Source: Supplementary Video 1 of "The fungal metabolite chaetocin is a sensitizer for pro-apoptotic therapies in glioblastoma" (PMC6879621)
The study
The authors screen epigenetic compounds on human glioblastoma cells in culture, alone or with TRAIL, a ligand of death receptors. They then study one compound, the fungal metabolite chaetocin, alone and in combination with TRAIL and other agents.

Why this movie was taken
It is the control of a four-movie set (control, chaetocin 100 nM, TRAIL 100 ng/ml, both together) made to see the timing and mode of any cell death. It shows U87MG cells given neither chaetocin nor TRAIL; whether vehicle was added is not stated. Single panel, transmitted light, greyscale, no fluorescent marker; 10x air objective, 37 °C, 5% CO2. Imaging began right after treatment. The supplement gives one frame every 6 min and 16 h, but the file has 448 frames, which does not fit, so the real interval and duration are unsure. No clock is printed. Printed scale bar 0.2 mm.

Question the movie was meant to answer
How do the shape, number and survival of these cells change over time without either drug, as a baseline for the treated cells?

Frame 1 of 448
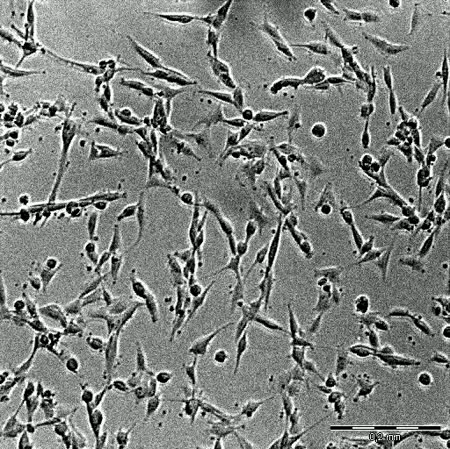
These are U87MG cells, a human glioblastoma line that grows attached to the dish. Integrin adhesions grip the surface while actin and microtubules stretch each cell into a spindle and drive its crawling. U87MG cells are known to gather into cords and clumps rather than spread as an even sheet. To divide, an adherent cell loosens its grip, rounds up and then respreads as two daughters. The treated movies test a different fate: TRAIL can engage death receptors and activate caspase-8, leading to shrinkage and blebbing, and chaetocin may alter that response. Here neither drug is present, so any division, movement or death is the baseline.

At the start, most of the population is attached and polarised, with tapered bodies, many some 50-100 µm long, drawn out into thin processes. Cells already touch end to end in branching chains and small clusters, but leave much open surface for migration and growth. Several line up along a straight track at the left, probably guided by a groove in the dish. Scattered round cells could be mitotic, poorly attached or dying; one frame cannot separate these. Small particles and knobbly clusters suggest that some cells were already damaged or dead, so the baseline is probably not free of death.

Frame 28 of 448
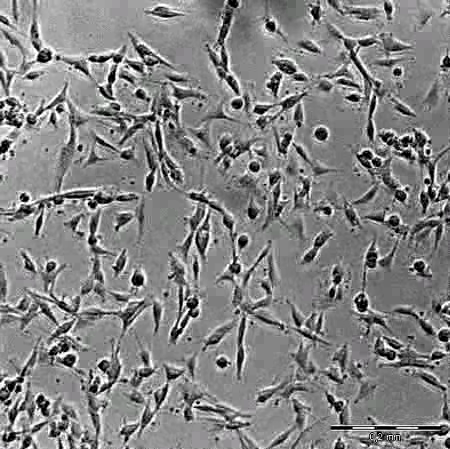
The untreated population is remodelling its network by crawling: cells retract processes, let go of neighbours and form new contacts, presumably through actomyosin contraction and adhesion turnover. At upper right a continuous chain breaks into separate short spindles and rounded cells. Nearby, a knot of rounded cells loosens into a row beside another clump, so cell contacts are being rearranged. Cells on the straight track stay aligned along it, which fits the guidance suggested earlier.

Left of centre, one cell of an elongated pair rounds up by frame 19 and is still a sphere now, while its neighbour stays spindle-shaped. This could be entry into mitosis, but no daughters have appeared. The isolated sphere right of centre stays round throughout. Two blended frames follow each original image, so the stated 6 min interval equals three frames and these 27 frames span about 54 min; ordinary mitosis, poor attachment or death all remain possible. Most cells stay attached and polarised, with no widespread shrinkage or blebbing.

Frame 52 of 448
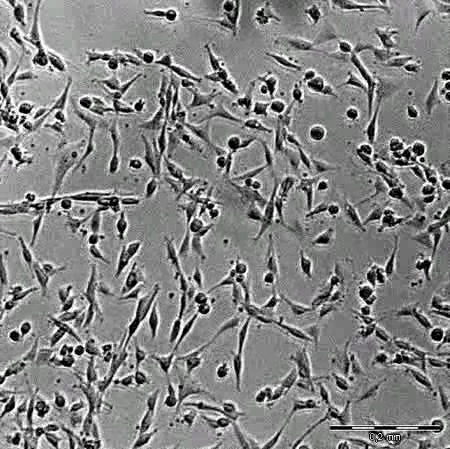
The untreated cells are still exchanging partners, now with more transient rounding. Upper left, the long cell bridging the network to the straight track separates: its lower part remains as a broad, fan-shaped cell with a foot on the track, while neighbours draw out into thin spindles. The chain at the top centre also breaks. Probably actomyosin tension pulls weak contacts apart while adhesions rebuild elsewhere.

Near that fan-shaped cell, a spindle shortens and becomes almost spherical between frames 44 and 52; others in the bundle above round up too. This could be mitotic entry or loosened adhesion. Left of centre, the sphere followed earlier becomes an oval with short processes by about frames 44-46, roughly 50 min after rounding, and is still one body at frame 52. Respreading without division fits best, since no pair of half-sized bodies appears, and death is unlikely. The isolated sphere right of centre has stayed round throughout, about 1.7 h, making ordinary mitosis less likely. No widespread blebbing or loss appears.

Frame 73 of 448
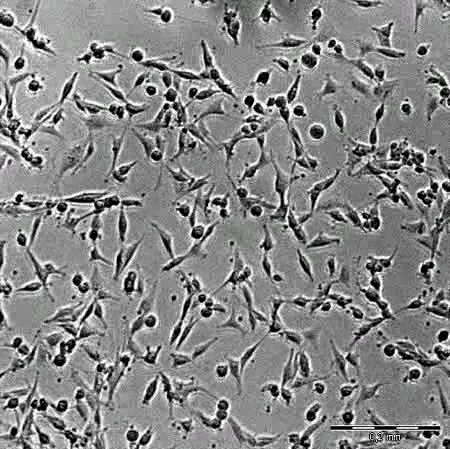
The untreated cells are still breaking and rebuilding contacts, and compact bundles now loosen along with the chains. The tight sheaf of parallel spindles upper left of centre opens into a mix of rounded, spread and spindle cells. At its lower edge, an oval cell pulls up toward the bundle by about frame 55, then stays round with a thin trailing process. This probably reflects actomyosin contraction against a tail that stays attached. Contacts also form: right of centre, a stack of rounded cells becomes a more continuous chain with tapered members, as if some regained adhesion.

Near the centre, a cell among flattened neighbours rounds up around frames 63-66 and is still a sphere at frame 73. It is a candidate for mitosis, but no daughters are visible. The isolated sphere nearby has now stayed round for about 2.4 h, further weakening ordinary mitosis, though not distinguishing arrest, poor attachment or death. Rounding remains patchy, and most cells keep their processes, with no widespread death.

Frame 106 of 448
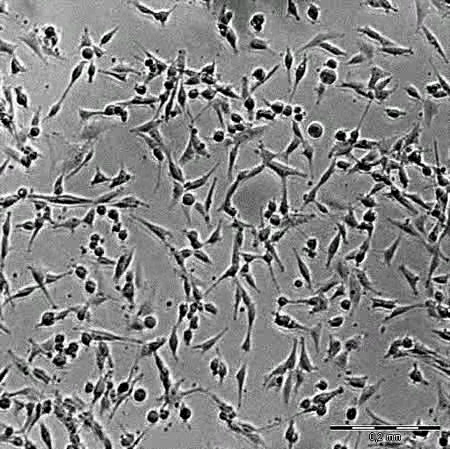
The untreated population now gives its strongest evidence of proliferation. The oval cell with the trailing process, below the bundle upper left of centre, stays a single sphere to about frame 85, roughly an hour after rounding, then is two smaller, touching bodies by frame 88. That fits cytokinesis, so I would revise the earlier retraction reading: the cell was probably in mitosis, still tethered by its tail. Below the straight track, another sphere elongates by frame 103 and is a waisted pair in the same place by frame 106. No neighbour enters, so this is a second two-way division.

Meanwhile the network consolidates. Upper-centre spindles draw back into a tight sheaf, so its loosening was reversible. On the right, knobbly clumps open into interlaced elongated cells, which favours regained adhesion over mass death there. The broad, flat cells above the track hold their ground while narrower spindles move around them, probably because they adhere more widely. The isolated sphere right of centre remains round and smooth after roughly 3.5 h.

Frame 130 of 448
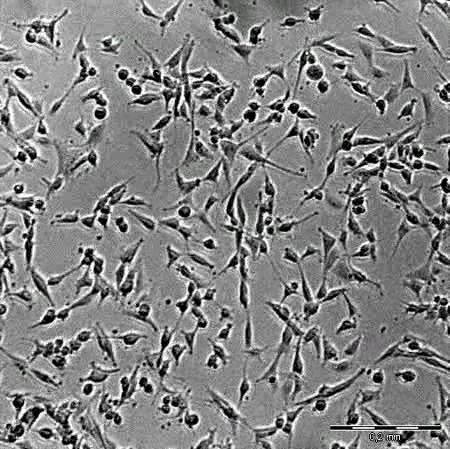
One untreated cell abruptly loses its round shape: the isolated sphere right of centre is smooth through frame 109, but by frame 112 its surface breaks into lobes, and it stays a knobbly cluster beside a spindle neighbour through frame 130. Such abrupt blebbing fits apoptosis, in which caspase-activated ROCK drives cortical contraction. Coming after about 3.7 h of rounding, it may be death from prolonged mitotic arrest, but without a chromatin or caspase marker a failed, multipolar division also remains possible. It looks isolated, since most surrounding cells stay spread and motile.

The straight row at the left also comes apart. Its long cells have separated into two clusters by frames 126-130, and no line remains between them. That weakens my groove reading: the cells themselves, held under tension, probably made the line. Meanwhile spindles below the centre string end to end into a long chain, so contact is still being rebuilt as it is lost.

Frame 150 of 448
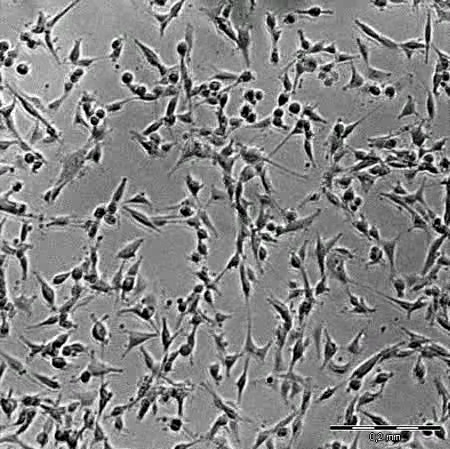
The untreated cells keep rebuilding their network, and one aggregate spreads again. In the lower left, a beaded row of rounded cells opens by about frames 143-150 into tapered cells with processes, so these cells were probably poorly attached rather than dead. Beside it, a long spindle shortens by frame 140 into an oval with ragged edges and stays compact through frame 150. Retraction or mitotic entry would fit; no daughters appear. At lower right, separate bundles join into a continuous arc, probably by new contacts under tension.

The very large sphere at upper centre-right breaks into several lobes between frames 136 and 139, but by frame 148 they have largely gathered into one pale, rounded body. This recovery fits a failed, perhaps multipolar, cytokinesis better than apoptotic fragmentation. A smaller sphere beside it, smooth to frame 145, is replaced by small touching bodies by frame 148, probably a division; its pale, vesicle-like look at frame 150 comes from blended images. Where the earlier lobed cell lay, a tapered body now stands, which weakens my apoptosis reading: respread products of an abnormal division, or an incoming neighbour, are also possible. Most cells remain spread.

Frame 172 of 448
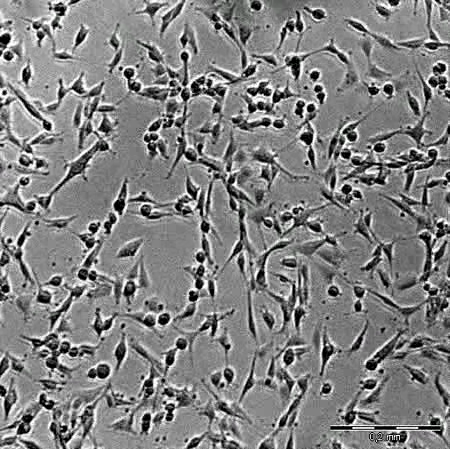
The untreated cells are still dividing, and the clearest case is now at upper centre-right. A smooth sphere in the loose chain at frame 150 is replaced by two smaller touching bodies by frame 154, which stay paired and rounded through frame 172. That fits cytokinesis with slow respreading. The ragged oval in the lower left has likewise given way to two tapered cells side by side. This now favours mitosis over simple retraction, although a neighbour could have joined it.

The fragmented giant cell is one smooth, round body again at frames 151-160, then settles as a dark, rough mass against a tapered neighbour. Cells that die by apoptosis do not usually reassemble, so furrow regression is the likelier reading. The sphere beside it has become a compact pair by frame 151, as expected for division.

Contraction is also reshaping the network. The broad cell above the former track narrows into a long band by about frame 161, and a tapered chain at upper centre beads up between frames 168 and 172, probably as actomyosin tension outweighs adhesion. The lower-right arc has split, so that joining was temporary. Most cells remain attached, without widespread blebbing.

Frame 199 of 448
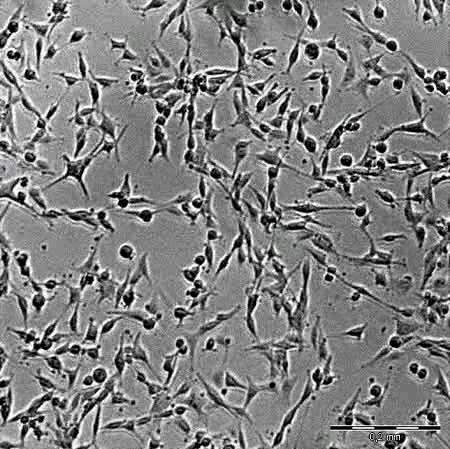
The untreated cells are both dividing and regaining their grip. At lower right, an isolated spindle shortens by frame 177, is a smooth sphere from about frame 181 through frame 193 and is two similar bodies, each a little over half the sphere's projected area, by frame 196. With no close neighbour to confuse the trace, this is the clearest mitosis so far, rounded for only about 30 min. Left of centre, a lone flat cell becomes a sphere by frame 175 and is still undivided, a candidate for mitosis. At upper centre-right, the rough body left by the giant cell swells back into a large, clear-edged sphere by frames 190-199, so that cell survived its break-up, probably as a polyploid cell.

The beaded rows at upper centre-right open from about frame 181 into separate tapered cells by frames 190-199, probably as new integrin adhesions let actin-driven protrusions extend. Their beading was therefore a reversible loss of spreading, not death.

The narrow band-like cell at upper left pulls out several arms by frame 190, suggesting tension shared between several adhesions. Just below, separate cells link into a long chain. I see no widespread blebbing.

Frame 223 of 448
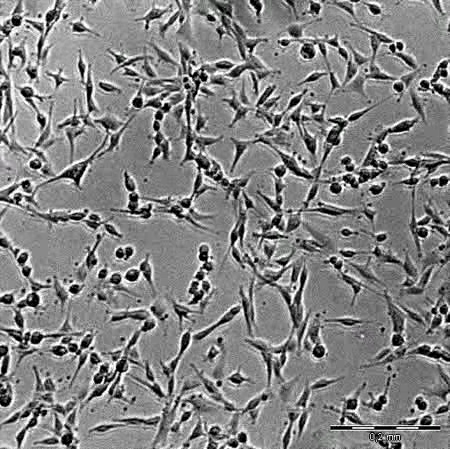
Another untreated cell appears to complete mitosis: the lone sphere left of centre, round since about frame 175, persists through frame 207 and becomes two smaller bodies by frame 211. They remain rounded through frame 223, so cytokinesis is quick compared with respreading. It was round for about 65 min, close to the 50 min or so from rounding to chromosome segregation in untreated U251 glioblastoma cells (PMC8306299). A sphere in the upper-right chain is also replaced by a touching pair, probably daughters.

Other rounded cells behave less normally. In the lower left, a large sphere that has been round for about 1.5 h persists through frame 217, then gives way to about three small bodies by frames 219-221; after such a delay a multipolar division is plausible, though apoptotic blebbing also fits. The re-formed giant cell at upper centre-right remains undivided, consistent with an abnormal, probably polyploid cell.

The many-armed cell at upper left loses side arms and narrows, probably as tension concentrates along one axis. Near the centre, loose cells gather into a beaded column that does not respread. Most cells remain attached.

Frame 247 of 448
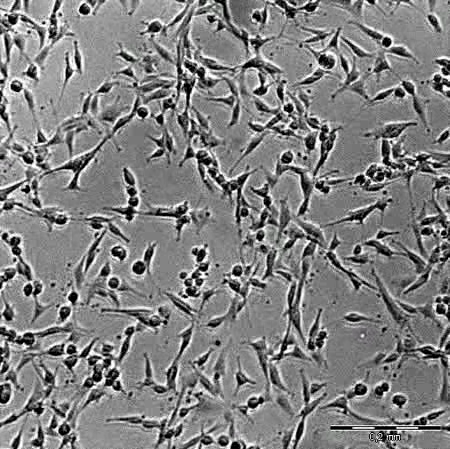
Untreated cells are rounding and fragmenting in ways a simple two-way division does not fully explain. Right of centre, a smooth sphere beside the rounded cluster persists through frame 235, becomes ragged and beaded by frames 239-243, then lies as two smaller bodies. Cytokinesis with cortical blebbing would fit, but so would apoptosis. At lower centre-right, another sphere gives way to several small bodies, again possibly a multipolar division or death. The presumed daughters left of centre look like one rounded cell by frame 247, so I would soften the earlier report of completed mitosis: furrow regression or overlap is possible. The enlarged cell at upper centre-right is still undivided after about 70 frames, making normal mitosis unlikely.

Nearby, actomyosin tension probably reshapes the mesh: a three-armed cell becomes a spindle, and an end spindle detaches by about frame 239. The central column loosens but does not respread. Most cells remain attached.

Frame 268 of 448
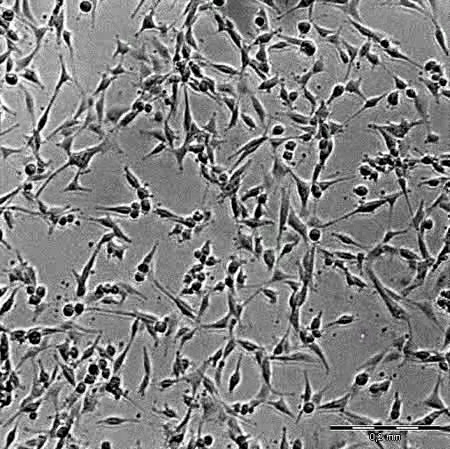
The untreated cells are dividing at several places, and some rounded ones are regaining their grip. Left of centre, a sphere that has been round since before frame 235 develops a waist by frame 250 and is two touching bodies by frame 253, a clean two-way cytokinesis. Right of centre, a smooth sphere above the forked cell persists through about frame 262 and becomes two smaller, touching bodies by frame 265, still paired at frame 268. At lower right, where the clearest mitosis left rounded cells, two small round bodies give way to tapered cells, probably daughters re-forming adhesions; they had not simply died. Below the right-hand dividing cell, another rounds up by about frame 263, a new mitotic candidate.

The enlarged sphere shifts along the upper network, still undivided after about 3 h, so it was not fixed in place. Left of centre, another sphere also becomes two bodies by frame 253, which then merge into a beaded row with neighbours. The doubtful daughters nearby become one ragged mass that puts out processes, so they survive.

Tension also redraws the mesh: upper-right spindles converge on a shared hub, while the horizontal chain left of centre splits into two clusters. Most cells remain attached.

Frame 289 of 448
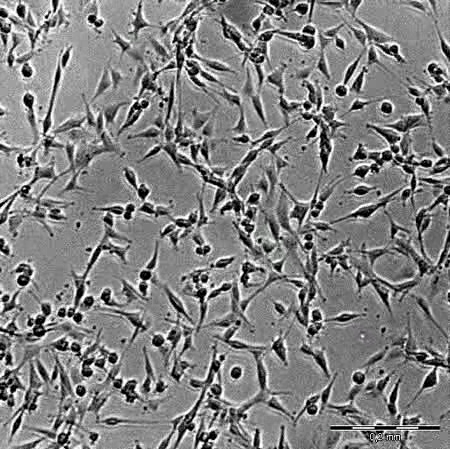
The untreated cells are still proliferating. Right of centre, the mitotic candidate that rounded at about frame 263 stays a smooth sphere through about frame 277, then is replaced by two stacked bodies by frame 280, probably daughters. It stays round for only about 30 min, half as long as the slower cell left of centre, so normal divisions here vary about twofold. At lower centre, an isolated spindle shortens by frame 282 and is a smooth sphere by frame 285, a likely mitotic entry.

Rounding can also end in respreading: a rounded cell just above the pair that divided at frame 265 draws out into a tapered cell between frames 271 and 274, and an oval cell farther right draws out processes. The tapered cell and its neighbours link the two hubs in a nearly straight cord from about frame 279, probably held by actomyosin tension. The enlarged upper sphere now looks two-lobed, but overlap with a second dark cell could explain that. No widespread death appears.

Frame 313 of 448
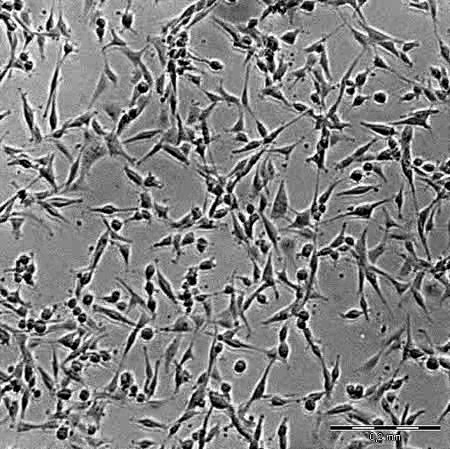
The untreated cells keep rounding and regrouping, but not every apparent pair is a division. In the lower left, a sphere is joined by a second body by frame 295, and the two then move apart while still round. The first keeps its original size and the newcomer is larger, so a neighbour moved in; true daughters are each little more than half the mother's area. At lower right, a sphere smooth through frame 307 does split into two by frame 310, but by frame 313 the products are lobed, so abnormal cytokinesis or blebbing is possible. The lower-centre candidate is still undivided after about 28 frames (56 min), not yet unusually long for mitosis.

Crawling also separates and reconnects cells. The ragged, broad cell in the lower left resolves into two crossing spindles by frame 301, and a nearby sphere is drawn against them. Right of centre, flattened cells ringing an open space retract into spindles around a hub, while others below string end to end. At the far left, a rounded cell tethered to a cluster is pulled into it between frames 307 and 310; its paling at frame 309 comes from blended images, not death. Most cells stay attached.

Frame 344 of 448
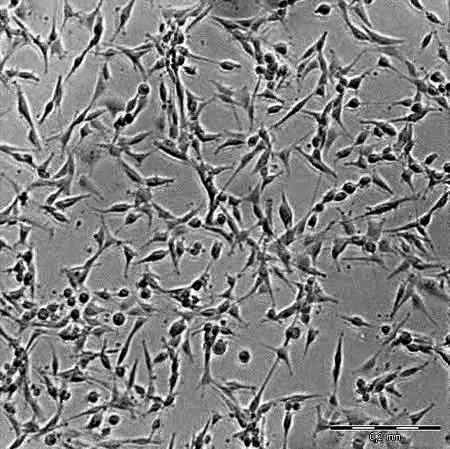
The untreated cells are mostly pulling their network into new shapes, and prolonged rounding is becoming more common. The lower-centre sphere is still smooth and undivided after about 59 frames (roughly 2 h). It has outlasted the cells that divided after 30-65 min, so delayed or arrested mitosis or poor attachment now seems likelier than normal division.

Beside it, an enlarged cell rounds up at the foot of a long spindle by frames 325-329, then rises about 80 µm along it between frames 331 and 344, in under half an hour. Rounded cells have few adhesions, so contracting neighbours probably tow it.

Left of centre, two touching rounded bodies stay compact from frame 313 through frame 343, neither breaking up nor respreading. They could be daughters that are slow to re-adhere, or the remains of a damaged cell; there is no fresh blebbing to favour death. Nearby beaded cells condense into a clump held by tapered arms. Right of centre, the straight cord breaks up, a beaded diagonal row forms, and an end cell becomes a lone spindle. Most cells stay attached.

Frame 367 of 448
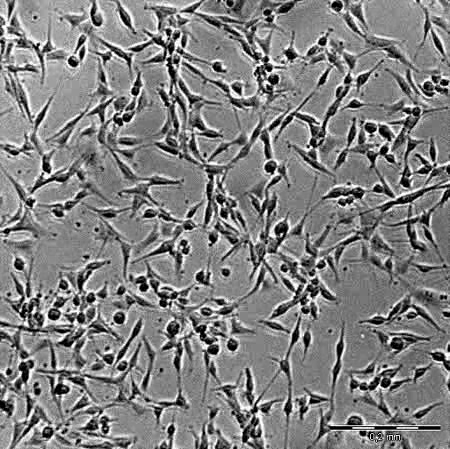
The untreated cells keep contracting and drawing neighbours together. Left of centre, the arm linking a forked cell to the broad cell below thins through frames 352-363 and is barely traceable by frame 367, probably because tension outpaced adhesion. Below, loose cells along the left edge pull straight into a taut band by about frame 359, while the clump above it collapses into lobed bodies and sinks into a growing nest of rounded cells. Contraction, poor attachment and some death could all contribute. Right of centre, the beaded diagonal row shortens into a compact cluster.

Near the upper left, a spindle shortens from about frame 347 and is a sphere by frame 356, then moves some 60 µm to its neighbour by frame 367, in about 15 min, probably reeled in by the thin process that still joins them. At centre, one cell rounds into a smooth sphere by frame 365, a new mitotic candidate.

The lower-centre sphere remains undivided after about 82 frames (roughly 2.7 h) and has drifted toward the nearby cluster; its smooth outline gives no sign of blebbing death. Most cells stay attached.

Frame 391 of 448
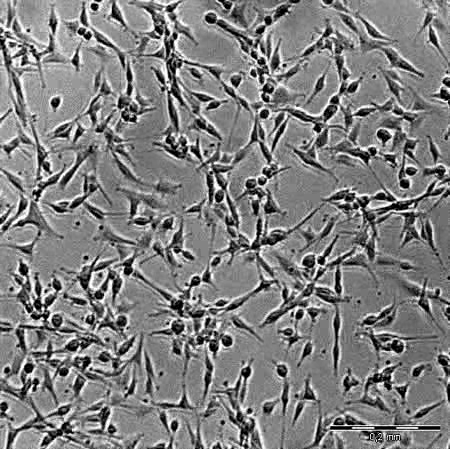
The untreated cells are regaining adhesion in the crowded lower left while tension builds new cords elsewhere. In the nest of rounded cells, many draw out tapered processes between frames 375 and 391, although two smooth spheres remain. This weakens my suggestion that death contributed much there; reversible loss of grip fits better. The taut band beside it frays into oblique spindles by about frame 387. Just above, loose cells link below the forked cell by frame 379 and straighten into a taut diagonal cord to the lower-centre cluster, probably under actomyosin tension.

At centre, the mitotic candidate stays round to about frame 379, some 30 min in all, and smaller round bodies lie there by frame 385; division is likely, but neighbours crowd the trace. Below it, a large rounded cell instead respreads between frames 385 and 388 without visible daughters. Upper left, a spindle detaches by frame 379 and rounds up. The lower-centre sphere remains undivided after about 106 frames (roughly 3.5 h), without blebbing.

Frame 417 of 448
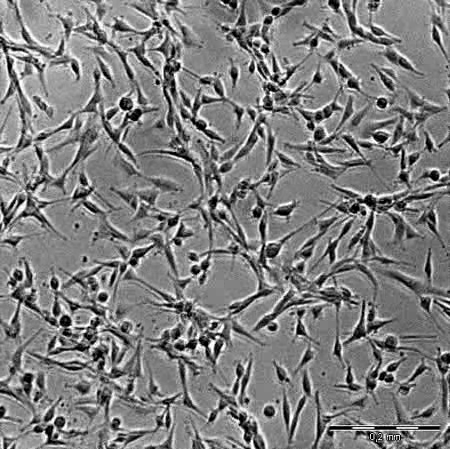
The untreated cells end several long roundings by dividing or respreading rather than by dying. In the lower-centre cluster, a large sphere that had been round since about frame 370 persists through frame 400 and lies as two touching bodies by frame 403. By frame 409 they are separate, and together they have about the sphere's area, so cytokinesis after an hour or more fits better than blebbing. The long-lived sphere beside it is last distinct at about frames 391-397; by frames 400-406 a tapered cell occupies its place. It has probably respread undivided after more than 3.5 h, although crowding prevents a secure match. In the nest to the left, one sphere looks paler and ring-like from about frame 409, perhaps flattening, while another stays dark and round.

Elsewhere cells regain adhesion: the detached upper-left cell elongates again, and the knobbly cluster left of centre opens into long, curved cells. Toward the lower edge, an oval cell becomes a smooth sphere by about frame 412, a new mitotic candidate. A straight strand crossing the nest disappears between about frames 403 and 409, probably releasing under tension. Most cells stay attached, without widespread death.

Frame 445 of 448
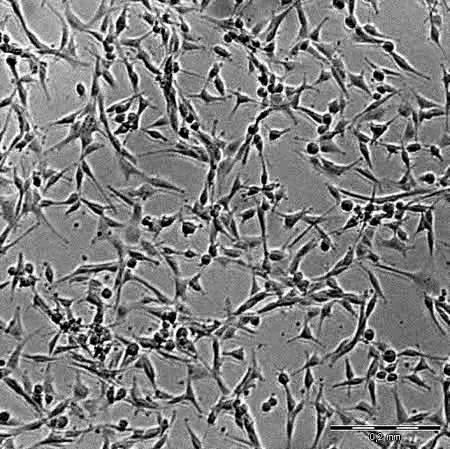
The untreated cells are still proliferating as the movie ends. The mitotic candidate toward the lower edge, round since about frame 412, remains a smooth sphere through frame 427 and is a waisted pair by frame 430. With about 35 min of rounding and no crowding neighbour, it is one of the two clearest mitoses in the movie. Below the nest of rounded cells, another cell draws in and is a large sphere by frames 433-439, and two smaller bodies lie there by frame 442. This also fits cytokinesis before respreading, less securely because neighbours crowd it.

The nest itself tightens into knobbly rows. One of its spheres is no longer traceable after frame 421, leaving smaller bodies, so contraction, division and some death remain possible. The sphere that had looked pale is probably the one that appears dark and smooth again and drifts toward the nest's lower edge, so it was not dying; loosening and regaining of adhesion, or a focus shift, could explain the paling.

Most cells stay attached, tapered and linked. The baseline is therefore proliferation and constant rearrangement, with scattered ambiguous break-up but no population-wide death.

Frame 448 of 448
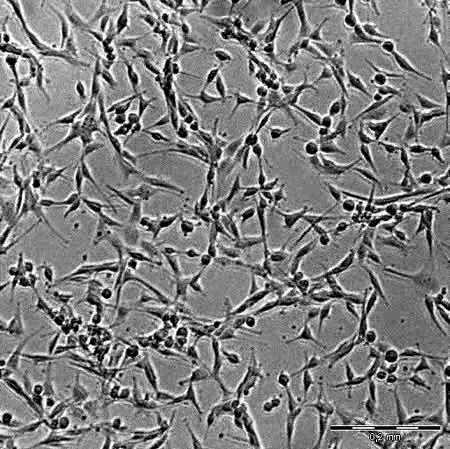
The untreated cells end the movie still moving and exchanging contacts, even over one original interval of 6 min. In the strand below the upper-centre hub, a cell that is already rounded at frame 445 shifts about 15 µm farther down by frame 448, while a narrow tapered cell still bridges the gap above. A rounded cell slides easily because it holds few adhesions, so a contracting neighbour probably draws it. At lower centre, a cell beside the cord is also compact and round at the end. Either could be in mitosis or simply poorly attached; the movie ends too soon to tell.

On the right, the broad cell pulls its long process back by roughly 25 µm from the spindle network, probably by actomyosin contraction after its tip adhesion released. The touching pair near the lower edge stays rounded, consistent with daughters respreading slowly after cytokinesis.

No new blebbing is evident. As a baseline, this means that rounding or contraction alone cannot count as drug-induced death; sustained fragmentation and loss of cells would be stronger evidence.

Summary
Untreated U87MG cells hold the dish through adhesions, and actin and microtubules stretch them into spindles. They crawl, join into chains and hubs, and release one another, presumably as actomyosin tension competes with adhesion. The file holds 150 original images with two blended frames after each, so the stated 6 min interval means 2 min per frame and about 15 h in all, close to the stated 16 h. At frame 1 the cells form a sparse network. By frame 130 (4.3 h) the straight row at the left has broken up and other cords have formed. Rounded cells repeatedly respread, as in the lower-left row by frames 143-150. Some spheres split into touching pairs, as expected for mitosis: frames 85-88, 103-106, 193-196 (6.5 h), 247-253, 277-280 and 427-430. Others stay round much longer or break into several bodies, which could be abnormal division or death. By frame 448 (14.9 h) cells fill more of the surface.

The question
The movie answers this well for shape, less fully for number and survival. Shape changes constantly and reversibly: spindles round, bead, retract and respread throughout, so rounding alone does not indicate drug-induced death. Number rises: dark cell bodies go from roughly 400 to 550, about a third more, and cell-covered area from about 56% to 69%. The count includes debris and can mark one cell twice, so the trend is surer than the numbers; division contributes, and migration into the field is not excluded. Survival looks high, because most cells are still attached and tapered at frame 448. Scattered break-ups, such as frames 109-112 and 217-221, mean that background death may not be zero, but its rate cannot be measured without a death marker. In the combined-treatment movie of the same set, by contrast, cells have become fragmented clusters across the field by about frame 250 and do not recover.

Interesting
First, rounding lasts about 30-65 min in cells that divide cleanly, near the 50 min or so from rounding to chromosome segregation in untreated U251 cells (PMC8306299), but over 3.5 h in the lower-centre sphere (from frame 285), which then probably respreads. Some cells may arrest in and slip out of mitosis; poor attachment is the alternative. I am confident of the variation, not the cause. Imaging H2B-GFP would test it.

Second, a giant sphere breaks into lobes (frames 136-139), gathers into one body within about half an hour and persists as a large cell for hours. Failed, perhaps multipolar, cytokinesis of a polyploid cell fits better than apoptosis; confidence is moderate. Another large sphere gives about three bodies (frames 217-221), which is less clear. Chromatin and tubulin imaging with a caspase-3/7 reporter would separate them.

Third, cells form taut cords that snap or fray, and rounded cells move along or toward neighbours (about 80 µm in frames 331-344, 60 µm in frames 359-367). Mechanical tension may organise the network and tow weakly attached cells. I am fairly confident of the rearrangement, moderately of tension. Laser-cutting a cord should cause recoil; blocking ROCK or myosin II should reduce it. Labelling N-cadherin would show whether junctions carry the load.

